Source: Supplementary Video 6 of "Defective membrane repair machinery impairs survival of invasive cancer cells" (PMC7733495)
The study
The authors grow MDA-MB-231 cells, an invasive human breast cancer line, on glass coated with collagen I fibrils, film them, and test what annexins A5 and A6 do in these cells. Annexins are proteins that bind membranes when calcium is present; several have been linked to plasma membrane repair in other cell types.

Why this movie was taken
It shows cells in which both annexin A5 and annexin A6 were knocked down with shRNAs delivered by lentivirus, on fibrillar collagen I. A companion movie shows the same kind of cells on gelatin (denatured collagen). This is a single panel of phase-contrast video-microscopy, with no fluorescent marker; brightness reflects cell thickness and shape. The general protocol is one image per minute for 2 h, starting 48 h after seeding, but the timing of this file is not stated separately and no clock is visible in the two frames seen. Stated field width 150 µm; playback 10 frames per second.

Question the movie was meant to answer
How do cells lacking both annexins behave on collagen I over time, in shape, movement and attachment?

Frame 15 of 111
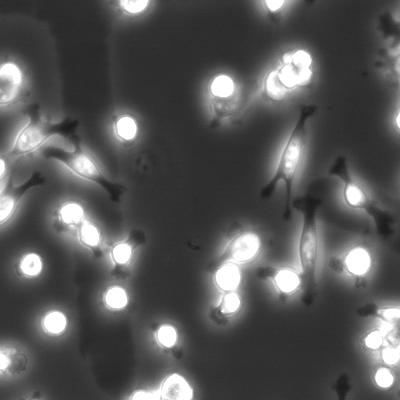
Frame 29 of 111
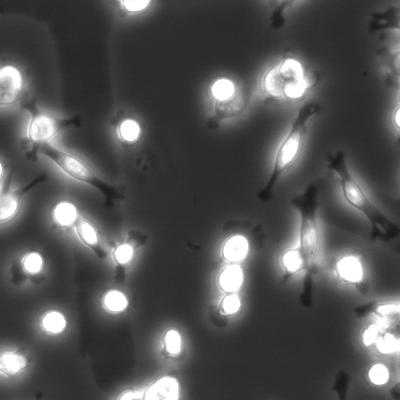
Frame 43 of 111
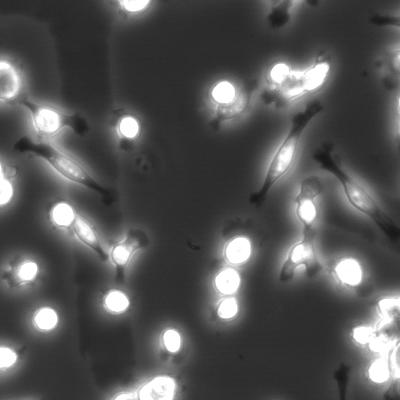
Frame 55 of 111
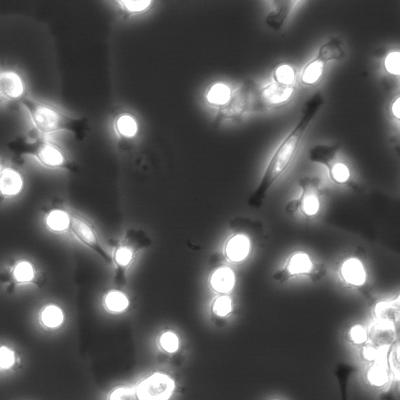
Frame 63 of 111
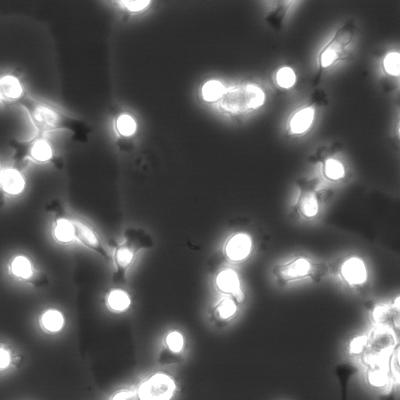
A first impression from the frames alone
One recoiled cell is round for about 65 frames, then rebuilds feet, flattens and contracts again. The notes treat the frame 4-5 collapse and the late two-footed spreading cell as separate events. Position continuity suggests they are the same cell. It rounds by frame 7 and stays bright and almost fixed in place. It shows a clear new foot by about frames 72-75, holds feet at both ends by about frame 97, flattens around frames 103-107 and thickens again at frame 110. Long rounding was therefore not death, terminal detachment or mitosis (no division is seen). The long lag before new adhesion is the unusual part. Candidate causes (inference) are slow integrin or membrane recycling, cortical tension that stays high, or recovery from a small resealed tear.

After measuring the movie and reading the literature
Recoiled annexin-depleted cell re-attaches rather than dying
In a movie of breast cancer cells lacking two membrane-repair proteins, one cell snapped into a ball, put out new feet about 20 to 35 frames later and partly flattened about 95 frames later, so its rounding was not death; a normal cell in another movie also snapped round and recovered, in fewer frames.

Untested first: this file has no scrambled-shRNA partner, no membrane-integrity marker and no stated interval. Whether the delay is unusual, and what causes it, cannot be decided here.

The authors filmed breast cancer cells lacking annexins A5 and A6 on collagen. Spindles became balls, which they took to be probably dying. The first reader claimed that one ball and one late-spreading cell are the same, with about 65 frames before a new foot.

The identity claim holds. One body is tracked from frame 1 to 110, moving at most 2.7 pixels per frame after rounding, with no division. It collapses between frames 4 and 5.

The timing claim fails. With contrast raised, faint pads appear at about frames 20-26 and a clear lower pad by 36-40. Measured brightness supports an upper-left pad from about 27-29 and a lasting lower pad from about 37; it does not independently confirm a lower pad before that, and it loses the pad briefly at 91-95 although the images still show it. A lasting foot thus came about 32-35 frames after collapse. Flattening is what was slow: it began after frame 94, was greatest near 106 and eased by 109. It was partial, and a second contraction is not established.

Among 6 recoils that I counted in this movie, 5 could be followed. Two clearly made new feet: the focal cell and one that did so in about 5 frames. One was uncertain. Two lost their feet and stayed round to the end, as the paper would expect. None became a spindle again. In addition, one cell that was round early spread into a two-footed spindle and contracted at 92-94.

A wild-type cell on collagen snapped round at frame 23, had a foot by 26-28 and was flattening by 38-40. So recoil with recovery does not need annexin loss. The wild-type cell was faster, but this is one cell against one. The knockdown cells on gelatin were surveyed, not tracked.

The simplest account is lost end adhesion under tension, then hesitant re-adhesion; MDA-MB-231 protrusion-retraction cycles are reviewed in PMC11062138. A small resealed tear remains possible, since these cells repair laser wounds poorly.

What remains is modest. Rounding was not death for this cell, whereas the text and Fig. 10b link rounding with death and release. That does not contest the halved cell count in Fig. 8, and it says nothing about the rounded population beyond the five cells followed.

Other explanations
1. Small tear, resealed, slow recovery. For: these cells fail to reseal laser wounds and show calcium oscillation according to the paper, and about 27% AnxA5 remains. Against: only that a wild-type cell recoils similarly and that this cell stays active; wild-type cells on collagen are also said to tear, so this is weak. Untested here. About 20%.
2. Dying cell (paper's reading of rounded cells). Against for this cell: feet and partial flattening, no detachment, about 105 frames. <5% for the focal cell; open for the two recoiled cells that stayed round.
3. Mitotic rounding. Against: one-frame collapse, one body throughout, pads made while round. <5%.
4. Two cells joined by mistake. Against: continuous track. <2%.
5. Phase halo mimicking a foot. Against: dark pad is local, changes shape, lasts tens of frames, absent at 8-16 under the same halo. <5% for the durable pad; more possible for the faint pads at 20-30.

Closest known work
PMC7733495 (source, opened): same movie and same rounding; reads rounded cells as probably dying; no recovery reported in what I read.
PMC11062138 (opened, passages): nearest outside paper. Review of cells on lanes, including MDA-MB-231: protrusion-retraction cycles, stick-slip adhesion, spontaneous changes between spread and moving states, oscillation periods 10-60 min. Same: this cell line repeatedly retracts and extends as part of normal motility. Differs: fibronectin lanes, no annexin knockdown, no full rounding with timed recovery in the passages read.
PMC6853323 (search abstract only): round, non-invasive MDA-MB-231 in soft collagen gels; no recoil timing.
PMC5696365, PMC6957514 (search abstracts only): annexin A4/A6 and A5 in wound closure; not shape recovery.
What is left as new: one double-knockdown cell followed from recoil through re-footing to partial flattening, contrary to the 'rounded means dying' reading for that cell. Five searches only.

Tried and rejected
Fixed dark-pixel threshold for timing feet: failed its own positive check, replaced by sector-minus-reference brightness and a kymograph. Late upper-left trace: contaminated by a neighbour's halo. Whole-frame registration: misled by moving cells, replaced by a static mark. Lag distribution: not attempted, too few recoils, no matched control, unverified intervals. The first report's wording 'several neighbours re-attach' was too wide and is now 2 of 5 including the focal cell; its description of a movie as 'without collagen or gelatin' is corrected to Supp. Video 2 (its field matches Fig. 1a, no-collagen row).

